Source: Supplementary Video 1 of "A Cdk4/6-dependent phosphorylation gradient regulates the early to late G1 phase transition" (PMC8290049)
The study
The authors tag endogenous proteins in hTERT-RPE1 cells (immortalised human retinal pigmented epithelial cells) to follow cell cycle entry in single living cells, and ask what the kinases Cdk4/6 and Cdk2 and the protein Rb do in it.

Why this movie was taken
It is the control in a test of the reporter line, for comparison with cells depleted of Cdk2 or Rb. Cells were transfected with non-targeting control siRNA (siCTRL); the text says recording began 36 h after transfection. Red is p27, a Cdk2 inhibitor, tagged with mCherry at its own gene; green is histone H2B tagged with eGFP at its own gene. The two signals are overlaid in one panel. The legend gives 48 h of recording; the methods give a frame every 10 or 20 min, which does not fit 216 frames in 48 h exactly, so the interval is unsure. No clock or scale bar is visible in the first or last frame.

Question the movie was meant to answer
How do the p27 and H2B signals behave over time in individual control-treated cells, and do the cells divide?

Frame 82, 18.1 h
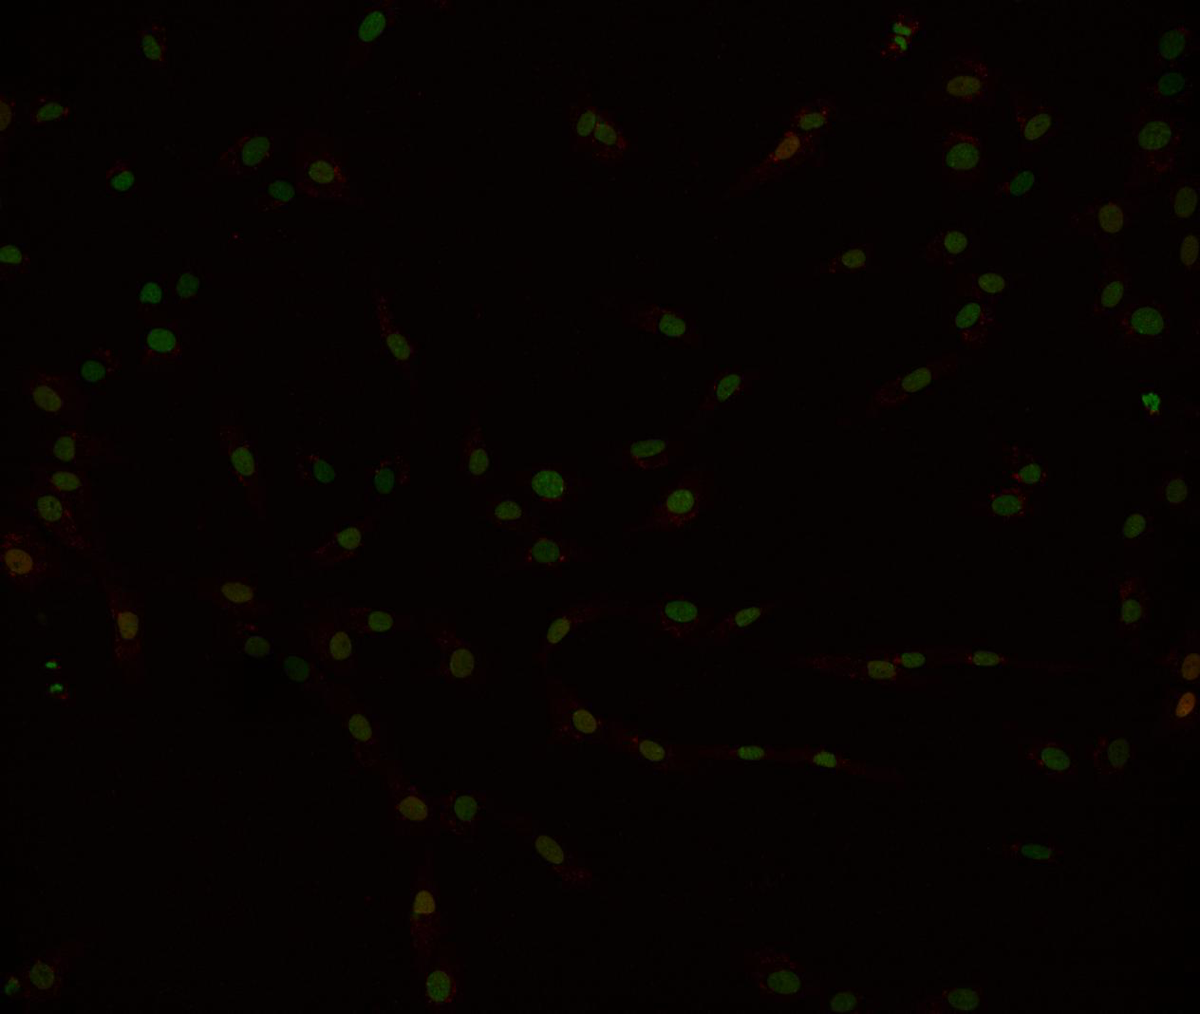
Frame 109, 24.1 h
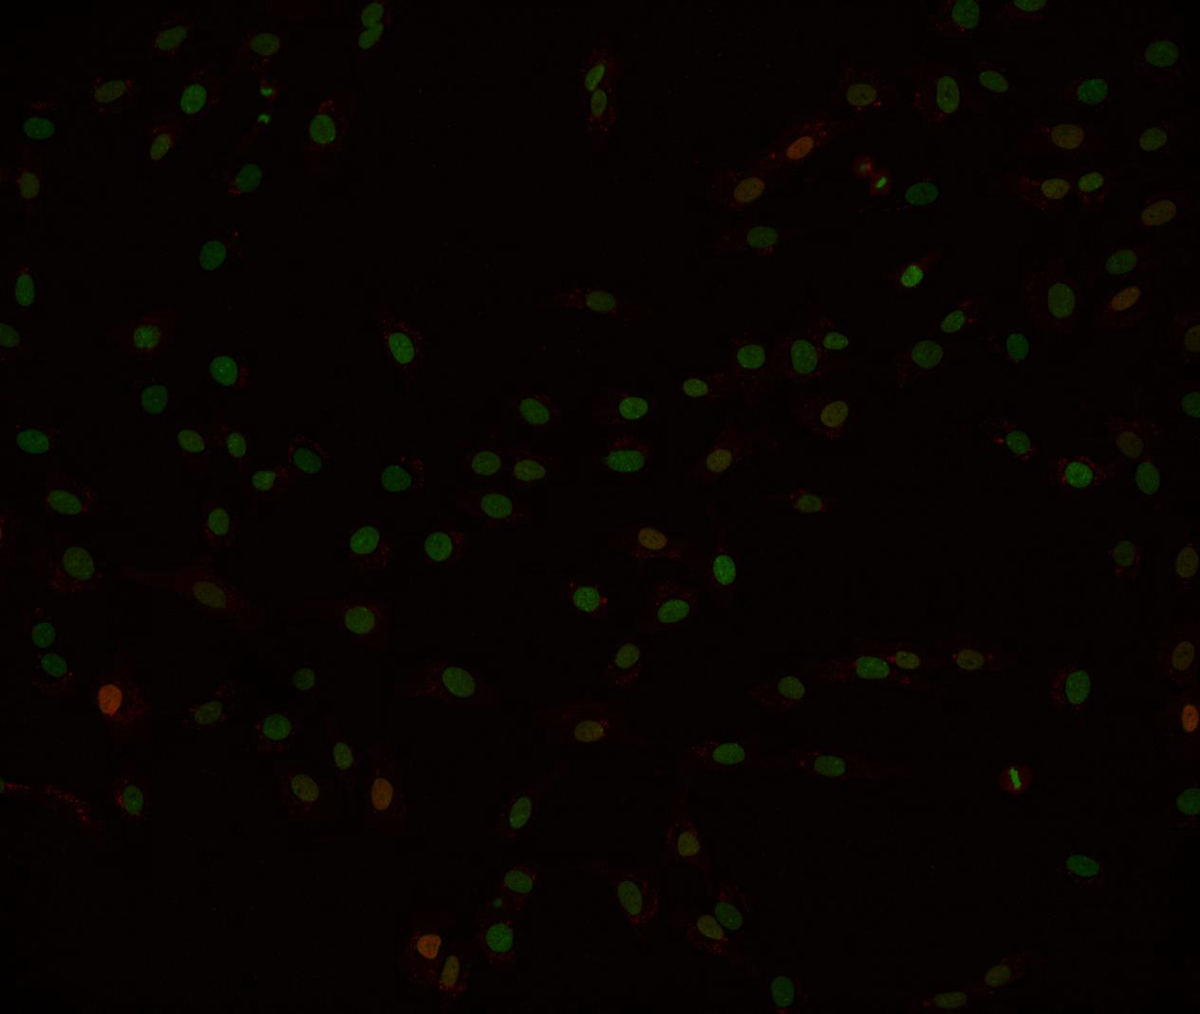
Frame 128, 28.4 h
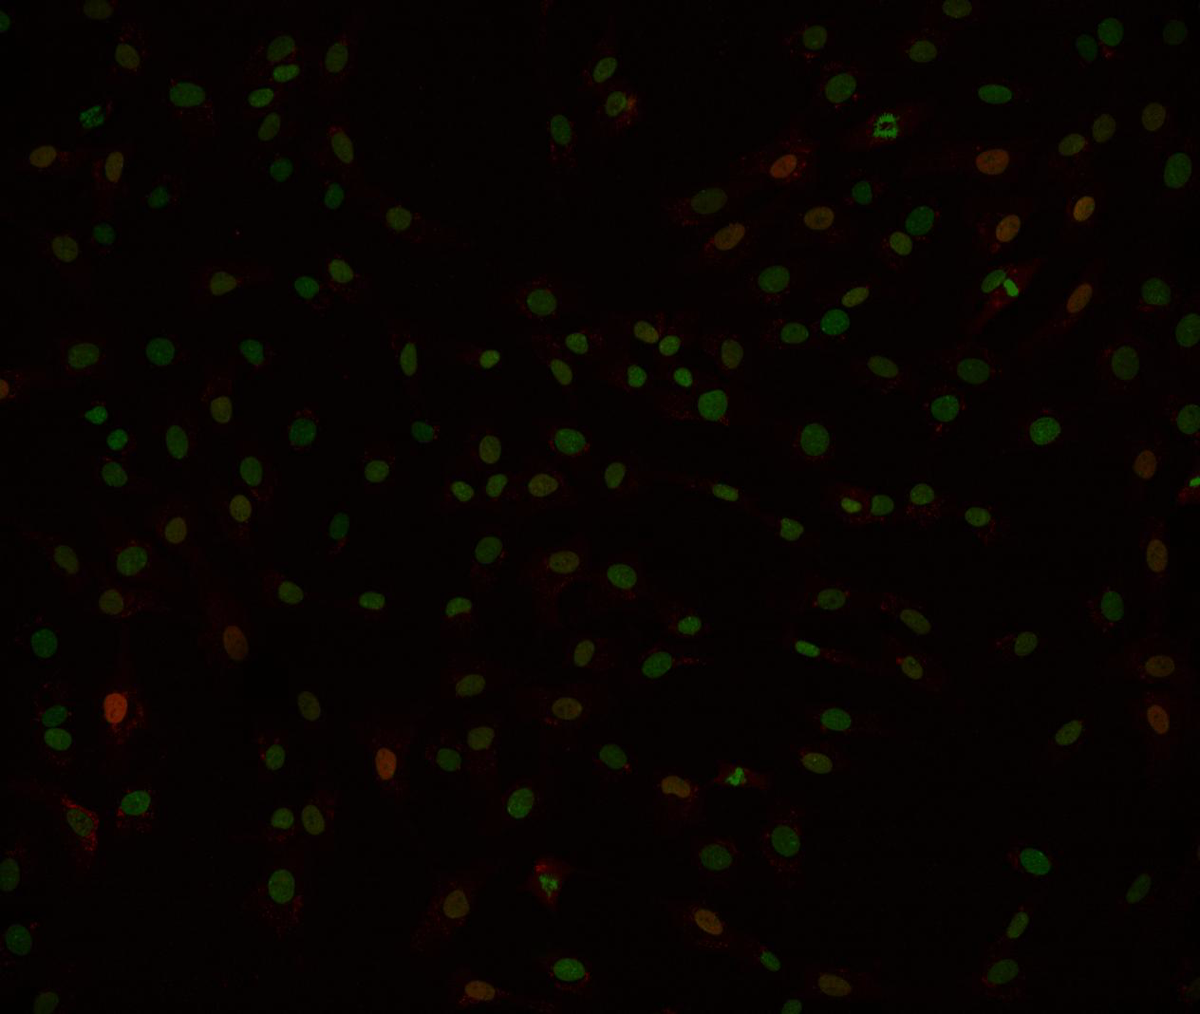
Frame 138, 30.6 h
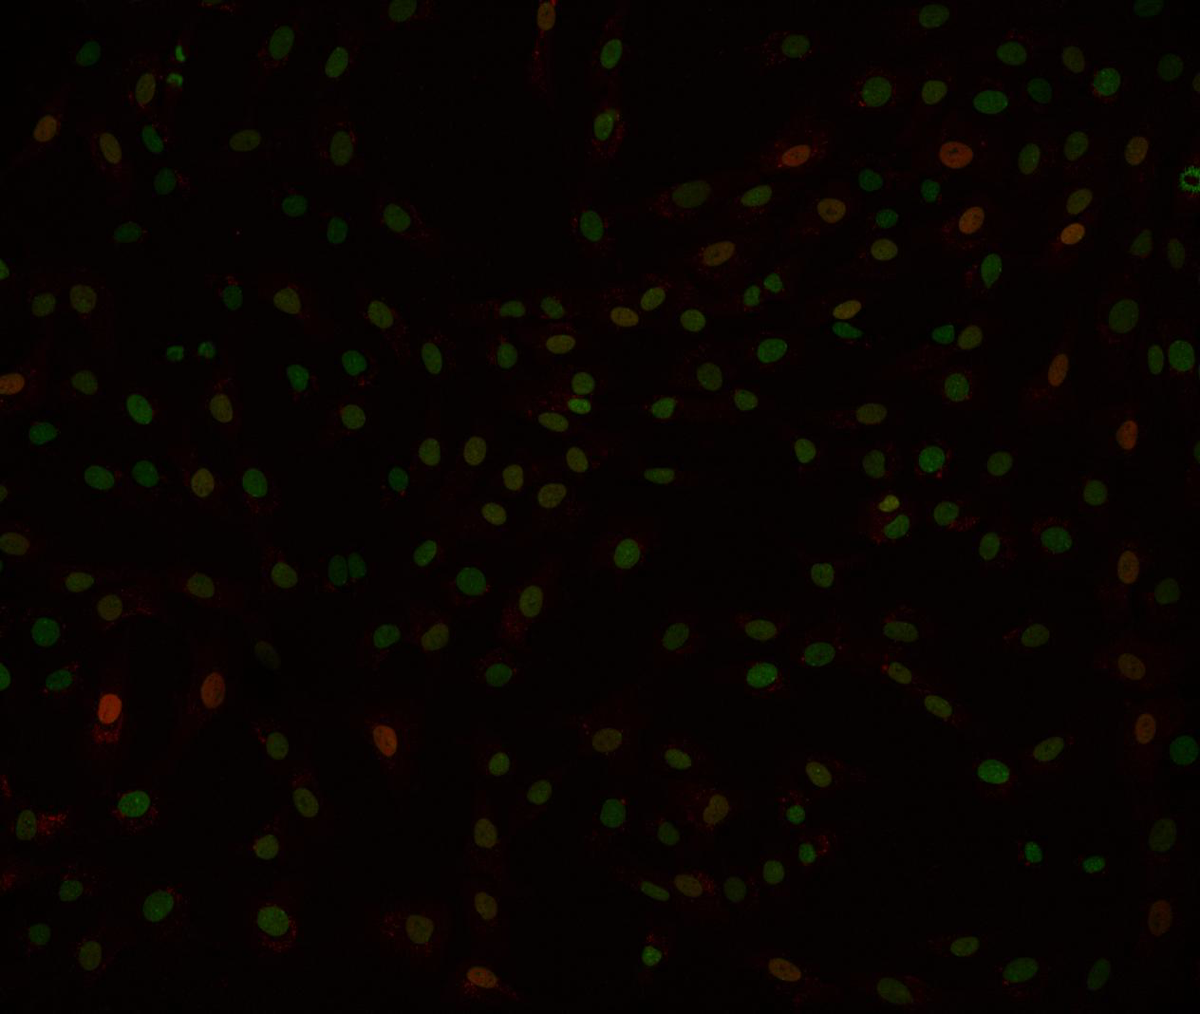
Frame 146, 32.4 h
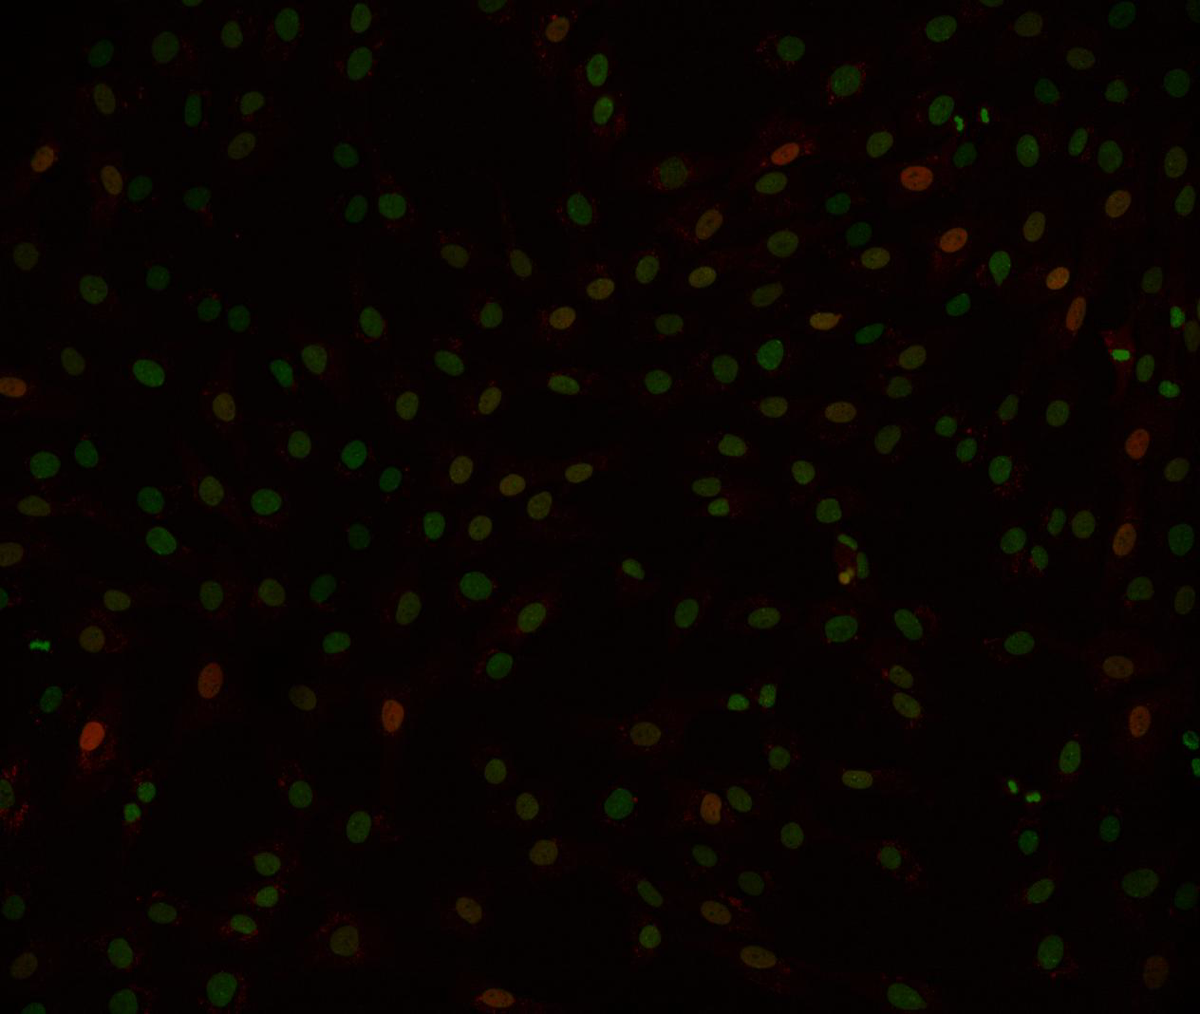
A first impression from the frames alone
A probable sublineage that cycles without a visible p27 pulse. Seen: among upper-right nuclei that gain p27 in G1, a few carry H2B with almost no mCherry contribution in any sampled frame. One is followable by position from about 17.6 to 28.8 h. By 30.1 h two small nuclei of the same kind lie there. One probable descendant stays p27-poor through 32.8-38.2 h, when other young cells show p27, and is large and H2B-positive by 41-45 h. Known: p27 normally recovers after mitosis, although cells with high Cdk2 activity at birth can keep it low. Inference: the p27-low state seems to pass from mother to daughters. It could be real (a born-committed lineage with no G1 pause) or technical (an untagged, silenced or differently edited p27 allele). A mixed reporter population would bias any count of p27-low cells in this and the knockdown movies. The earlier p27-fall statistic was relative to each cell's own peak, so it could miss a nearly absent pulse. Identity between sheet frames is probable, not proven.

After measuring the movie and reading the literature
Some reporter cells never show red p27
Roughly one nucleus in eight in the control movie carries no measurable red p27 signal and its daughters do not either, and such cells are also found where the cell cycle is blocked and p27 should pile up, so a missing or silent red tag is likelier than cells that skip the p27 brake.

What cannot be tested comes first: no movie shows genotype, total p27 or Cdk2 activity, so the cause below is inferred.

What is seen. The first reader noticed a few nuclei with green histone and almost no red p27, and suspected inheritance. Nuclear mCherry does split into a narrow group at background and a broad group above it. 63 of 436 long tracks fall in the dark group, with equal green and darker cytoplasm, though a few tracks are intermediate, some of them in dim edges. The named nucleus divides at frame 135 and both daughters stay dark; more dark divisions follow nearby. Several such lineages make up 9% of nuclei early and 15% late.

Of 158 divisions, sisters were both dark in 27, both red in 123 and mixed in 8; seven mixed pairs look like tracking errors and one is ambiguous. Two further events conflict between mother and daughters: one at a dim edge, the other a mother hovering at the threshold, which remains unresolved. No dark daughter among 54 exceeded 4.4 grey levels at 1-10 hours, and every one of 246 red daughters reached at least 8.4. Dark cells load histone and divide, at a pace not distinguishable from the rest.

Do they skip the p27 brake? If Cdk2 kept p27 low, arrest should restore red. Under siCdk2, tagged nuclei brighten about threefold while dark nuclei persist. This test is mixed early on: dark cells increase and still divide to about frame 97. Later it is clearer: 17 of 20 long dark tracks show no mitosis, 17 of 20 lose histone signal, and all 20 stay dark. After 48 hours of palbociclib, 3 of 81 nuclei are dark in a separate red panel; that is few cells, but it rules out an overlay effect. Dark nuclei also occur under siRb.

A missing or silent mCherry allele fits best. All five clones shown by PCR carry a heterozygosity band, so loss or silencing of one allele would be enough and untagged p27 might pulse unseen. Against this, the supplement reports a single amplified clone, and the siCdk2 FACS plot shows no obvious negative cluster.

The Methods drop "all cells with no p27 signal", and Fig 1 plots only cells above zero. I found no description of the class itself. The lesson is modest: counts of p27-low nuclei from these movies include some that cannot report p27, in shares that differ between movies.

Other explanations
1. Born-committed cells, high Cdk2 keeping p27 low: about 5%. For: they divide, in the control perhaps slightly faster (p=0.26), and early in siCdk2 too. Against: 17 of 20 long null siCdk2 tracks show no mitosis yet stay dark; 3 of 81 nuclei dark after 48 h palbociclib; no null daughter pulses; below tagged S/G2 cells.
2. True loss of p27 protein expression: about 7%. For: also heritable and drug-independent; null share rises 9% to 15% and null cells increased more than tagged ones early in siCdk2 (about 8 to 21 by a check, against 66 to 110 by a check, different segmentations). Against: needs both alleles lost, whereas the PCR shows a heterozygosity band; migration may explain the rise. Not measured.
3. Compression or overlay effect: about 1%. For: block noise around green nuclei. Against: equal green, separate panels.
4. Illumination fall-off at edges: about 2% for the class as a whole; it does explain some intermediate tracks.
5. Unrelated cells mixed up by position: rejected for the group by sister concordance.

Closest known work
Nearest opened: PMC8290049 (source): the same cells, with a filter that discards no-p27 cells. Left as new: that they are a discrete, inherited class, their share in each movie, and that they stay dark in arrest. 
PMC4402508 (opened by keyword passages): the same group's CRISPR-rAAV method on CDK2 and CDK1; >85% site-specific recombination of Neo-resistant clones, 96-well isolation, removable cassette. The passages read do not describe tag-negative cells within a tagged clone. 
Abstracts only, not opened: PMC4802413 (Cdk2-p27 double-negative feedback at G1/S); PMC5464964 (endogenous PCNA reporter); PMC8703172 (mVenus-p27K- and spontaneous G0); PMC10359942 (mother cells instruct daughter fate); PMC11236703 (E2F-CDK2 commitment); PMC12346671 (knock-in pools, clonal variability). None, by abstract, reports a tag-null subpopulation in this line. Six searches are not proof of absence; that knock-in cultures can contain untagged cells is general knowledge.

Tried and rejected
My first draft said no null nucleus was mitotic in siCdk2 sampled frames; the every-frame test found null-type mitoses up to about frame 97, so the arrest claim is narrowed to later frames. The apparent late loss of null cells in siCdk2 came from segmentation beside bright red cytoplasm; green-based counting stays at 20-23. The 8 mixed sister pairs and 2 mother-daughter conflicts are not used as switching, but one (frame 82) is unresolved. Faster cycling is not established. Rising null share is confounded by migration. Absence of perinuclear red granules in null cells, suggested by eye, was not borne out. Frame interval could not be settled. A check returned nothing and was redone.

